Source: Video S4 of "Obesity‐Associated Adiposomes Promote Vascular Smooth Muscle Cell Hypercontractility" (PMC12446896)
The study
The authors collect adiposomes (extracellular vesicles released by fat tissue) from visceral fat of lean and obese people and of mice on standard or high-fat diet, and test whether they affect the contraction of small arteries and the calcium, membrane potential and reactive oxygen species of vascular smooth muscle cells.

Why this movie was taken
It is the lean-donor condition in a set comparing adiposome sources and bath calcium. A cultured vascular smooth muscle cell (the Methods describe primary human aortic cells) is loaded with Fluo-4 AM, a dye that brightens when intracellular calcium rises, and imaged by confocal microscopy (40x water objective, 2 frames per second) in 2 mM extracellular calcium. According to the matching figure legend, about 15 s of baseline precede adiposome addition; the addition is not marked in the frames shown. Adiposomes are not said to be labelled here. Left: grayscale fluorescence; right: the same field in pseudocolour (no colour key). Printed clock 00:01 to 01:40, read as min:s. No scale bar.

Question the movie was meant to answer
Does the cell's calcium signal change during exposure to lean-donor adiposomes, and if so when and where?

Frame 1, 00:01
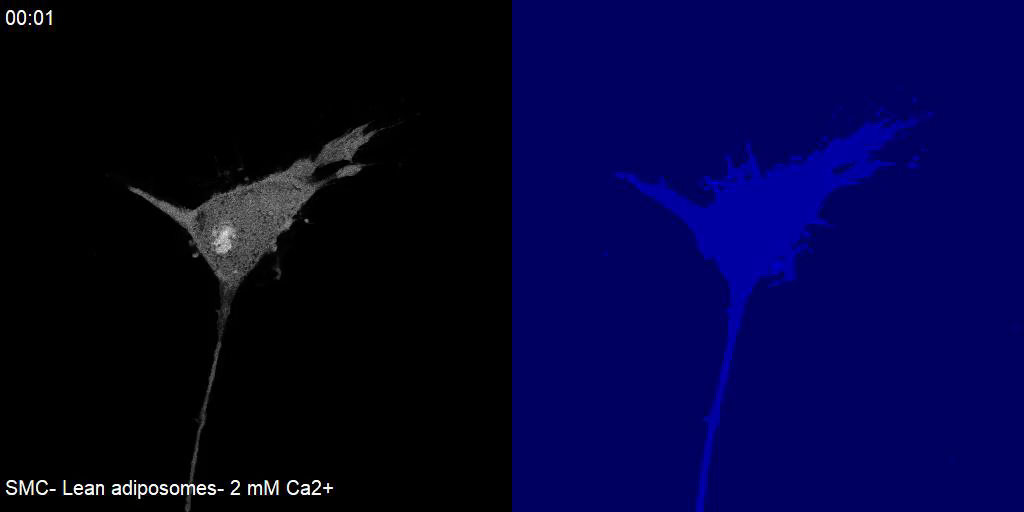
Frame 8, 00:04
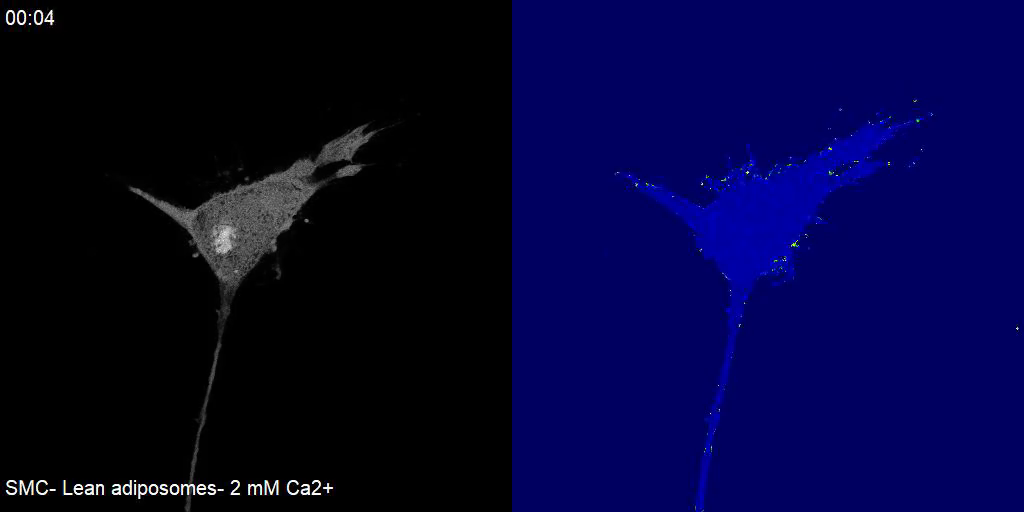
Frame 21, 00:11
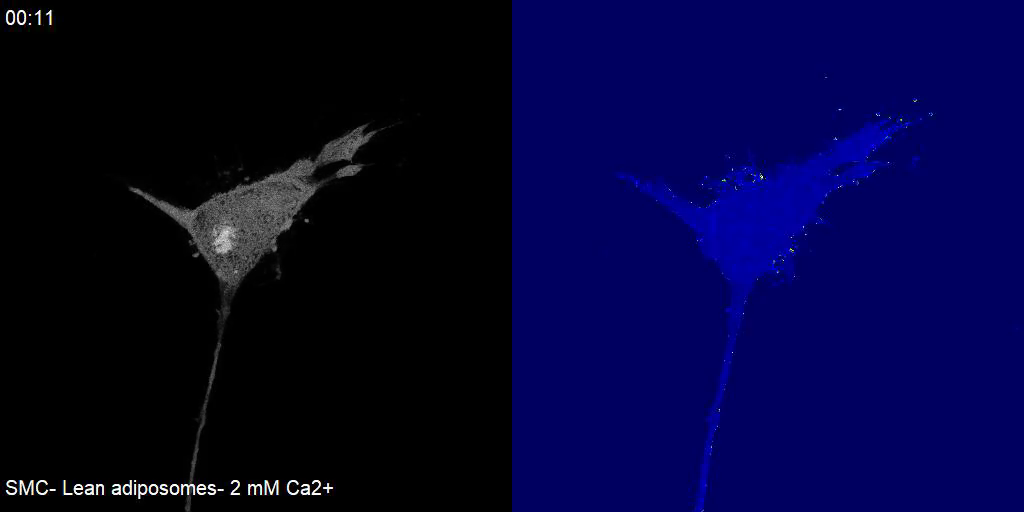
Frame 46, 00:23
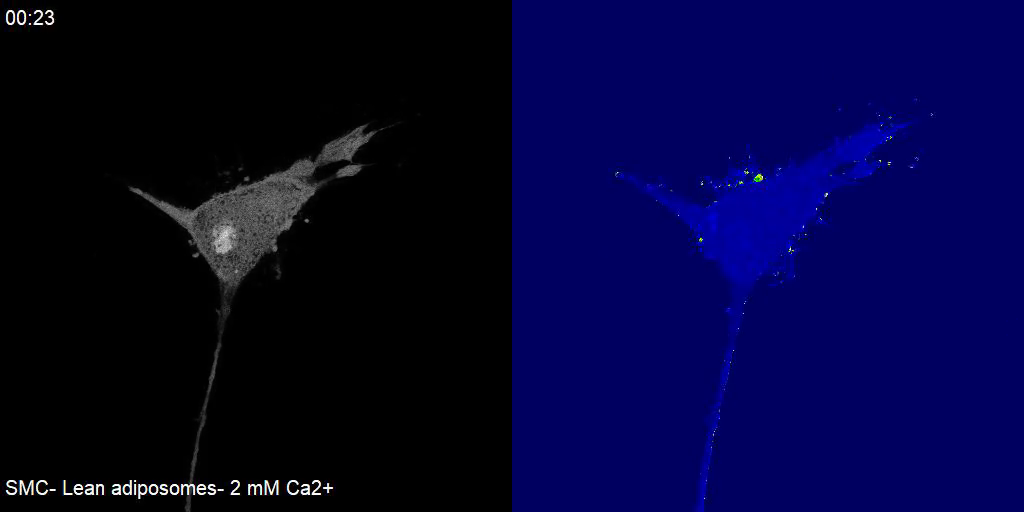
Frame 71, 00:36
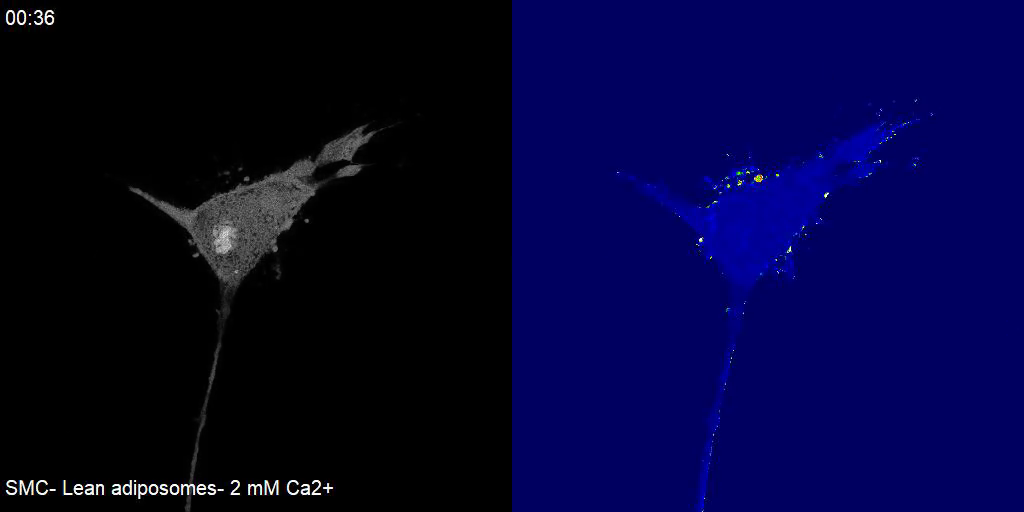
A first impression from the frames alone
Fine projections disappear while stationary round bodies grow in the same zone. Seen: at 00:01 the baseline-scaled view outlines several spike-like projections above the body. They fade over the movie, while a row of compact round bodies appears in the same zone, enlarges, stays in place and does not recover. The first body was already brightening before the expected addition at about 15 s, and the notes put its final width at about twice the start. Inference: thin projections could be pearling or swelling, or migrasome-like bodies could be growing on retraction fibres. A calcium-dye ratio view would then report a shape change as a calcium-like signal. Slow focus drift across projections at different heights remains a rival.

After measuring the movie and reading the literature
Swelling blebs at cell edge mimic calcium signals
In one muscle cell, 12 small round bodies at the edge grow within 100 seconds and light up the calcium map, probably because the edge is swelling into blebs, although a slow change of focus cannot be ruled out.

What decides this cannot be tested here. There is no z-stack, no volume dye and no vehicle movie, so focus, swelling and cause are not separable.

What is seen: in this one cell, 12 round bodies on the soma rim grow in the raw grayscale. Sorted by position, three rim bodies stay flat and no round one shrinks; the 20 shrinking sites lie on the long process, the arms or the clock text. The brightest doubles its width, and its amplitude levels off while the width goes on growing; a neighbour stays unchanged. The soma dims 8%. The bodies lie all round the rim, so the upper zone is not special.

The spikes do not disappear as described. They are about one grey level. One ends where it began; the other falls early, then holds while the bodies grow. Together they lose about 165 units, and one body gains about 3,760. They look bold at 00:01 because the first ratio frame is uniform.

I favour blebbing of the margin, about 65%. Video S5 helps: a smooth process becomes about ten stationary beads. Video S8 may show the same at one end by eye. S7, S6 and S10 show no net growth, so the clear repeat is 1 of 5. S6 and S10 had no bath calcium, but two cells, one already covered in round bodies, do not establish calcium dependence.

Against me: thin parts of the cell dim 29%, as a rising focal plane would cause. In S5 two margin bodies first dim, then grow, and spikes dim before the addition; two off-cell objects brighten three- to fourfold with the soma. Those fit focus drift or retraction, and they confound S5 brightness. Focus remains at about 27%.

The trigger is untested. By 15 s, 6 of 14 growers were already more than 10% up, so adiposomes are not the sole cause if addition came then. Cells also pass from calcium-free buffer to the test bath. Migrasomes are unlikely, as most bodies sit on the soma rim.

Fig 5A shows the white spots and Fig 5D has two late-rising traces; I found no comment on shape in the passages read or supplement text. The supplementary figure images could not be opened. The nearest work opened, PMC7817837, shows expanding tumour-cell blebs with raised calcium signal and a volume control. What remains new is only this case, and its warning: with one dye and a fixed F0, a local change of shape can look like a local calcium event. It does not show that the paper's large soma transients are wrong.

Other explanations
1. Slow focus change through fixed bodies: about 27% as main cause. For: differential dimming; area above 50 grey falls 9,618 to 7,859; S5 dim-then-bright margins. Against: b8 constant, no shrinking round rim body in S4, process width stable 3.6 to 3.5 px, new beads on a smooth process in S5. Deciding test (z-stack) cannot be run.
2. Visible threads converting to bodies: in S4 about 5%; loss and gain are unmatched in size and time. In S5 it is more open: a spike at (46,207) falls to 0.31 while a ball at (35,202) next to it rises to 3.9, but the spike falls long before the ball grows, and the lost 320 units are fewer than the gained 1,380.
3. Migrasomes: about 3%; bodies sit on the soma rim, no migration in 100 s, no marker.
4. Calcium rise in pre-formed bodies without growth: about 8% alone, possible in addition; width doubling argues against.
5. Settling dye particles: under 3%.
6. Ratio noise explains pseudocolour speckle and vanishing spikes, not grayscale growth.

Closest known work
Nearest, PMC7817837 (opened, part read): expanding blebs of tumour cells carry raised calcium-dye signal with constant soma, measured against RFP; ionophore or thapsigargin enlarges blebs. Same: growing round blebs, bright in a calcium probe, soma not rising. Differs: tumour cells, fast cycling blebs, volume control.
PMC12338662 (opened): endothelial blebbing and vesiculation after histone or ionomycin with membrane dye. Differs: cell type, up to an hour; histone blebbing more extensive in low calcium, opposite to the weak trend here.
PMC9950420 (opened): local swellings on retraction fibres become migrasomes; differs as these bodies are on the soma rim.
PMC13083957 (abstract only): calcium in expanding blebs drives expansion. PMC3443220 (abstract only): receptor-triggered blebbing in HEK293. PMC11853634 (abstract only): phototoxic beading of mitochondria.
Left as new: only the case, cultured smooth muscle in an adiposome calcium assay, where growing rim bodies appear as hot spots in the F/F0 map. None of my searches found that in print.

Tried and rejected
A check failed (module missing). A check census for S6 returned 0 sites because the soma mask failed, so that zero is not used; its S4 and S5 flat counts include soma texture. A check replaced it but still admits caption text, process texture and S5/S10 background specks as sites. DoG counts: S4 28 up/10 down, S5 50/30, S6 21/26, S7 25/8, S8 19/13, S10 35/49; noisy, and the S7 excess did not survive a check. Gaussian fits for b5, b6 and b7 are unreliable early. Texture as focus index inconclusive (0.100 to 0.086). Process roughness also rises in S4 (0.117 to 0.193) and S6 (0.344 to 0.438; 0.265 to 0.337) as signal falls, so small rises are not counted as beading. Calcium dependence is weak: two 0 mM cells, one already covered in round bodies, and 1 of 3 other 2 mM cells clearly positive. Search for phototoxic or pearling smooth muscle gave no direct match.

